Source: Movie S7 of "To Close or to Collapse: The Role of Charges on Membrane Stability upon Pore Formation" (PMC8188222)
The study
The authors make giant unilamellar vesicles (GUVs, cell-sized bubbles of a single lipid bilayer; no living cells) from neutral (POPC) and negatively charged (POPG) lipids. They perturb the membrane with electric pulses or a detergent and compare how vesicles of different composition respond.

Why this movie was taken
It belongs to the detergent experiments, done without any electric field. Concentrated Triton X-100 was added to the chamber (final 1 mM) containing POPC:POPG (1:1) GUVs. The membrane carries 0.1 mol% of the red lipid dye DPPE-Rh, shown here in grey, so brightness reports labelled membrane. Single panel, epifluorescence. The printed clock counts from the start of observation, not from detergent addition, and runs from 0.00 to 14.85 s over 297 frames (about 0.05 s apart). No scale bar is visible. The file is labelled Movie 7; a similar epifluorescence movie (Movie 9) has 3.5 mM CaCl2 added, and the frames alone do not fully exclude it.

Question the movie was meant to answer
How do the shape and integrity of a charged vesicle's membrane change over time in the presence of detergent?

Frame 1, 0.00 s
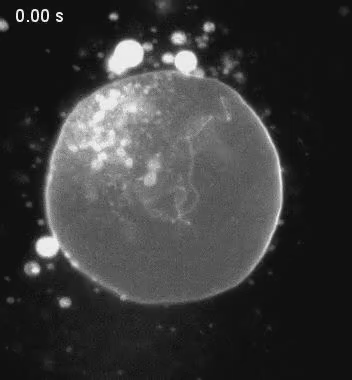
The subject is a giant vesicle: one fluid bilayer, about two molecules thick, enclosing aqueous solution, with neutral POPC and negatively charged POPG in equal parts. Lipids diffuse freely within it, and the hydrophobic cost of exposed edges normally keeps it sealed. If a pore opens, membrane tension tends to widen it while edge tension pulls it shut. In other work, PG lowers edge tension, making charged membranes harder to reseal. Triton X-100 inserts among the lipids and crosses between leaflets, which adds area; it can also stabilise pore rims and, at high enough dose, carry lipid off into mixed micelles. The experiment asks which of these steps the charged membrane goes through, and how fast.

At this moment the membrane still encloses its lumen: DPPE-Rh traces a continuous rim with no resolvable gap, although smaller pores would escape detection. The slightly flattened, not quite circular contour suggests some spare area and low tension, possibly because detergent has already inserted, since the clock began after an unknown exposure. Small vesicles or lipid aggregates cluster on one side, and thin threads, probably membrane tubules, cross the vesicle's face; both could predate the detergent. The grey interior is mostly out-of-focus membrane, not labelled contents.

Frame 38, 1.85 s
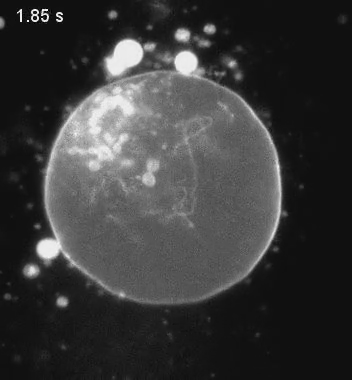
The vesicle stays sealed at optical resolution and keeps its size, so any detergent in the bilayer has not yet opened a large pore or removed a visible share of the lipid. Its rim still bends gently, with shallow flats and shoulders that shift around the contour. This supports the earlier reading of low tension: there is enough spare area for thermal motion to deform the membrane, and little pull to widen a pore.

The threads across its face writhe and re-loop within a second while staying in the same region, as flexible membrane tubules would. More short threads become visible beside the cluster, either newly formed or drifting into focus. Within the cluster, separate bright bodies have rearranged into a continuous arc and a short chain. They may be small vesicles moving together or linked, pearled tubules; fusion cannot be told from overlap here. Triton's added area could feed such structures, but these frames do not show that.

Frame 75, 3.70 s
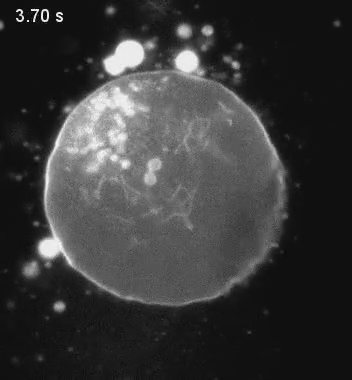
A large pore most likely opens now, and the vesicle loses its sealed outline within a single frame. The rim is still thin, continuous and gently undulating at 3.65 s; at 3.70 s one flank has become a broad, ruffled band, and angular kinks appear beyond it. The overall diameter hardly changes, so this is local failure, not gradual loss of lipid.

A darker zone appears on the vesicle face exactly beside the ruffled flank, as expected if one of the two stacked membrane sheets, above or below focus, has opened there and its loosened margin is folding. The border of this zone is still diffuse, so the pore edge itself is not resolved. In the authors' companion movie of a pulsed charged vesicle (Movie 2), a growing macropore also shows a dark zone bordered by a ruffled fringe. The preceding slack outline gives no sign of high tension; PG and Triton could instead have made the edge so cheap that little tension was needed, though the frames cannot show the cause.

The long thread dims along its upright stretch and the cluster resolves into more separate bodies, but both changes begin by about 3.55 s while the rim is intact. They reflect movement or a small focus shift before the failure, not flow through the pore.

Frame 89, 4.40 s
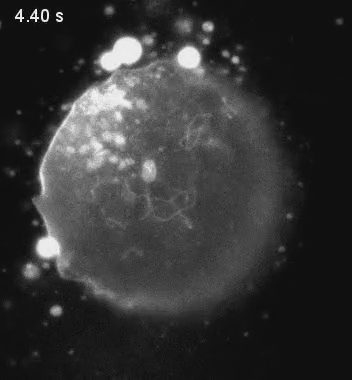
The vesicle is bursting: the pore widens across one face in less than half a second and does not reseal. From 3.75 s a dark zone with a fairly straight leading boundary sweeps from the ruffled flank toward the cluster side. It passes the vesicle's centre by about 3.85 s, has crossed roughly 0.6 vesicle diameters by 4.15 s, then slows sharply. Behind it the DPPE-Rh signal falls by about a third and stays there, so one labelled sheet has probably withdrawn while the opposite one remains. The boundary is best read as the withdrawing margin, out of focus. Ruffling spreads around the rim together with it, leaving a crisp edge only beside the cluster, where kinks and a pointed fold show slack membrane. Charged PG and Triton could both lower edge tension and so remove the force that would close the pore.

The threads persist as connected loops, so this first retraction does not destroy them. The touching pair keeps its waist until about 3.85 s, then, as the boundary passes, becomes a rod by about 4.0 s and an ovoid by 4.40 s. This is probably the neck of one dumbbell-shaped inner vesicle opening once the outside solution reaches it; fusion of two vesicles is possible. In the companion phase-contrast movie (Movie 6), several tubular and dumbbell vesicles inside a bursting GUV round up in the same way after the pore opens.

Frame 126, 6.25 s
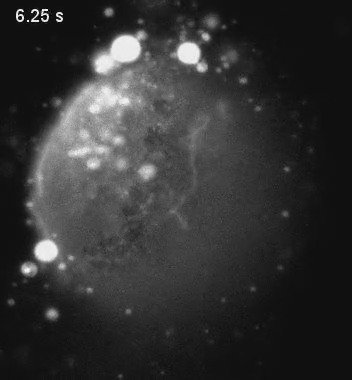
The burst enters a second stage: the sheet left behind by the first retraction now perforates. From about 4.7 to 5.0 s it becomes mottled with small, irregular dark patches, first on its lower flank and then in a ragged band through the centre. These are probably gaps or thinly labelled zones in a lace-like membrane, as expected if Triton and charged PG make pore edges cheap enough for many to persist; folds or stacked fragments could look similar. Beyond the band the face fades to smooth haze, while nearby small vesicles stay bright, arguing against bleaching. The footprint of the haze barely shrinks. The last crisp rim blurs, partly through a focus shift from about 5.1 to 5.4 s, and it has moved outward since the pore opened, so the open membrane is probably flattening or being carried by flow.

The small thread loops fade as the mottled band appears, while the long upright thread, present before the pore opened, becomes clear again in the same place with its forked lower end. It is therefore a pre-existing tubule, not a product of the burst. The ovoid body rounds up by about 5.0 s, to a diameter near 1.4 times that of each starting bead. That is roughly what conserved membrane area would give if the body also took up solution, although blur makes this approximate.

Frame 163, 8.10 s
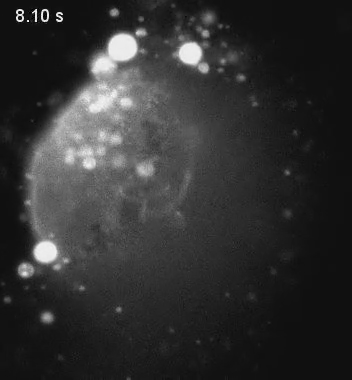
The torn membrane is consolidating into a smaller perforated remnant on the cluster side, while the far side of the old vesicle keeps losing label. The textured sheet draws back gradually from the lower flank, and its fine dark patches give way to fewer, broader ones. This suggests gaps merging as the lace between them breaks or is dissolved, although slight defocus could smooth the texture too. This withdrawal takes seconds, whereas the first sheet retracted in under half a second; the slower pace fits membrane that has already lost its tension, with further change probably driven by detergent.

The long thread keeps its forked lower end but bows and smooths, until by 7.50 to 7.80 s it lies along the boundary between textured membrane and haze. Since the same thread crossed the face while the vesicle was still closed, it is more likely a tubule along which the withdrawing sheet now ends than an edge newly rolled up; its upper part then fades or leaves focus. In the cluster, a rod lengthens into an arc by 6.85 s, then resolves into separate beads, consistent with a tubule pearling, or a vesicle chain turning. The large neighbouring vesicles persist, so visible breakdown is uneven.

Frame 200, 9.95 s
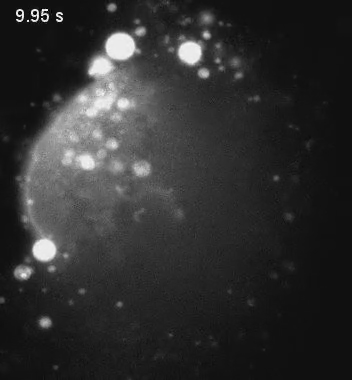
The perforated remnant keeps shrinking toward the cluster side, as its free border erodes while the opposite rim holds. The curved thread along that border fades by about 8.70 s, and the textured membrane it bounded soon gives way to haze. The thread and sheet therefore seem to be linked by then, perhaps a tubule attached along the withdrawing border; either could also have left focus. Lower down, dark gaps open into the surrounding haze, leaving short, branched strands that shift and then thin to a faint curl and a few spots by 9.95 s. They are probably the last bridges between merged pores, together with remains of the forked tubule end, breaking, retracting or being dissolved by Triton, though some may have left focus.

The surviving rim stays smoothly bowed between its large neighbours, so the remnant is probably an open, curved cap, perhaps held by those contacts. In the cluster, two touching bodies become one brighter body by 9.35 s, from fusion or overlap. The large neighbours keep their size, so solubilisation is not yet general.

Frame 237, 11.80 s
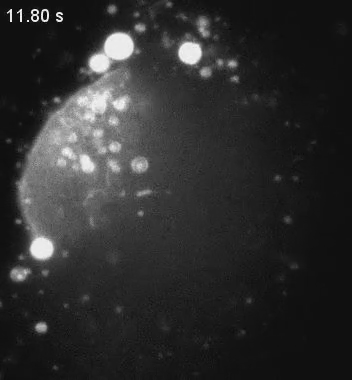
The vesicle remnant survives as an open cap that keeps losing membrane at a steady, modest pace: over nearly 2 s its bright area falls by roughly 10 to 15 percent, much as it did in the previous interval. There is no second abrupt collapse, as expected for slow edge retraction or Triton removing lipid from a sheet already without tension. Along the free border, the faint curl shortens to a compact spot by about 11.20 s, and a nearby wispy strand gives way to a short, bright rod by 11.80 s. Edge tension probably draws leftover bridges into compact pieces, although a strand turning or coming into focus could look similar. Fine strands still hang from the cap's lower border.

Focus softens, then sharpens by 11.80 s, showing the upper rim running past its neighbour to a blunt, apparently free end. That supports an open sheet and weakens my suggestion that contact holds it there. The rim is now straighter, with a blunt corner, as expected for slack membrane. A bright cluster body now shows two lobes, so fusion there looks less certain. The touching pair that rounded up earlier, now in focus, proves to be a closed ring with a smaller body inside. The large neighbours still keep their size, so wholesale solubilisation remains unseen.

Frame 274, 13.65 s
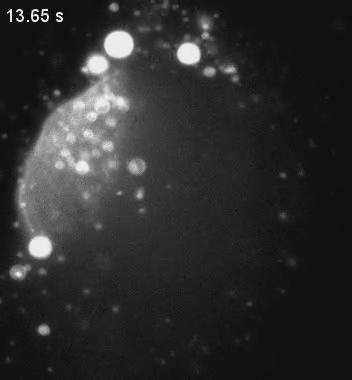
The open cap keeps shrinking, by about a tenth of its bright area, now most clearly at its upper free end. The membrane tip there narrows to a point by about 12.40 s, then shortens until by 13.65 s only a faint, frayed haze marks where the rim had run past its neighbour. Edge tension pulling the sheet back, Triton removing lipid from the border, or the tip folding out of focus could each explain this. The adjoining rim now bends slightly inward, and a corner shows on the outer side near 12.1 s and then smooths out; a sealed, pressurised vesicle would resist both, but a slack open sheet allows them.

Along the lower border, the last strands give way to isolated spots. The short rod turns while staying elongated until about 12.65 s, then appears as a compact, lobed body by 13.50 s. This suggests a detached tubule rounding up or pearling, or simply tipping end-on.

Most cluster vesicles keep their places, shifting by no more than about 2 percent of the original vesicle's diameter, and only one or two move farther toward the rim. Such small, individual movements fit vesicles resting on or tethered to the cap better than flow carrying them away. They and the large neighbours persist, so the detergent has still not dissolved all bilayers.

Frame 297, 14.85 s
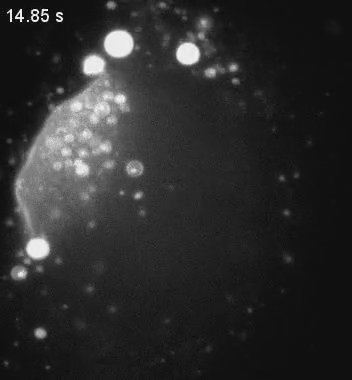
The vesicle ends the movie as an open, slack cap that is still losing membrane while its rim changes shape. Its bright area falls by another 5 to 8 percent in 1.2 s, close to the earlier pace. The surviving rim, evenly bowed at 13.65 s, flattens into straighter stretches that meet at a distinct corner on the outer side by 14.85 s. A similar corner came and went near 12.1 s, so this is probably the continued bending of a loose sheet; a sealed vesicle under tension would round it out. The upper end still tapers to a point beside its neighbour, so shortening is slow there, and only a little of the frayed haze is lost.

Cluster vesicles keep their number and layout, as if adhering to the cap, and one nearby still shows a closed ring with a body inside. Triton has therefore not dissolved every bilayer. Over the movie, this charged membrane opened abruptly, lost one face in under half a second, failed to reseal, became perforated and then eroded slowly. That fits low edge tension from PG plus detergent, although no neutral vesicle is shown here to separate their effects.

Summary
A vesicle stays closed because exposed lipid edges are costly: edge tension closes pores, while membrane tension widens them. Triton X-100 inserts into the bilayer, can stabilise edges and, at high enough dose, dissolves lipid. In other work, 50 mol% anionic lipid roughly halves edge tension (PMC9710609), and Triton crosses the bilayer in under a second and adds area (PMC6733941).

Here the POPC:POPG membrane kept a continuous, gently undulating rim and nearly constant size from 0.00 to 3.65 s, with flexible threads across its face. At 3.70 s one flank ruffled and a dark zone appeared beside it, the onset of a large pore. Its boundary passed the centre by about 3.85 s and crossed about 0.6 diameters by 4.15 s, leaving about two thirds of the face's label, so one sheet probably withdrew. From about 4.7 s the remaining sheet looked perforated. Its dark patches became fewer and broader, and by 8.10 s it had contracted into a remnant beside the cluster. That remnant then shrank steadily, and the border strands broke up or shortened until about 13.65 s. At 14.85 s a slack, angular cap remained, and many small vesicles persisted. Retraction and lipid removal probably both contributed.

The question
The charged vesicle kept its shape, failed abruptly, never resealed, lost one face within half a second, became lace-like and eroded to an open cap. The movie answers the question clearly for the sequence in this one vesicle: 3.65 s shows the last closed rim, 3.70 s the onset, 3.75 to 4.15 s the sweeping boundary, 8.10 s the perforated remnant, and 11.80 and 14.85 s the persistent cap. The authors' companion movies agree: another charged GUV in Triton opens and fails to reseal (Movie 6), while with calcium the vesicle shrinks for tens of seconds without fragmenting like this (Movie 9).

It answers only partly for mechanism. The pore edge is out of focus, leakage is not measured, and widefield haze hides membrane out of focus. The detergent exposure time is unknown, and without a neutral or detergent-free vesicle, the contributions of PG and Triton cannot be separated. Complete solubilisation is not shown.

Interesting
First, many small vesicles outlast the large membrane, and the tangled cluster becomes a set of distinct round bodies. Movie 6 shows the same rounding of enclosed tubules and dumbbells after the pore opens, so contact with the outside solution is a likely trigger. Enclosure may have shielded them from detergent. Their survival is clear, but the cause is uncertain. Longer recordings with labelled detergent and controlled flow would test it.

Second, the remnant's rim moves outward by about a tenth of the original diameter between 3.70 and 14.85 s. The neighbours move less and not in one common direction, arguing against uniform stage drift. The opened sheet may be flattening, or flow may be pushing it. I am confident of the displacement, less so of the cause. Fast three-dimensional imaging with tracer beads would separate these.

Third, the touching pair keeps its waist until about 3.85 s, as the boundary passes, and is a single round body by about 5.0 s, with a diameter near 1.4 times that of each starting bead; by 11.80 s it shows a closed ring with an inner body. One dumbbell opening its neck and swelling at constant membrane area is the likeliest reading, with moderate confidence because widefield blur limits the size estimate; fusion remains possible. Confocal imaging of two differently labelled vesicle populations, with a contents-mixing assay, would test this.

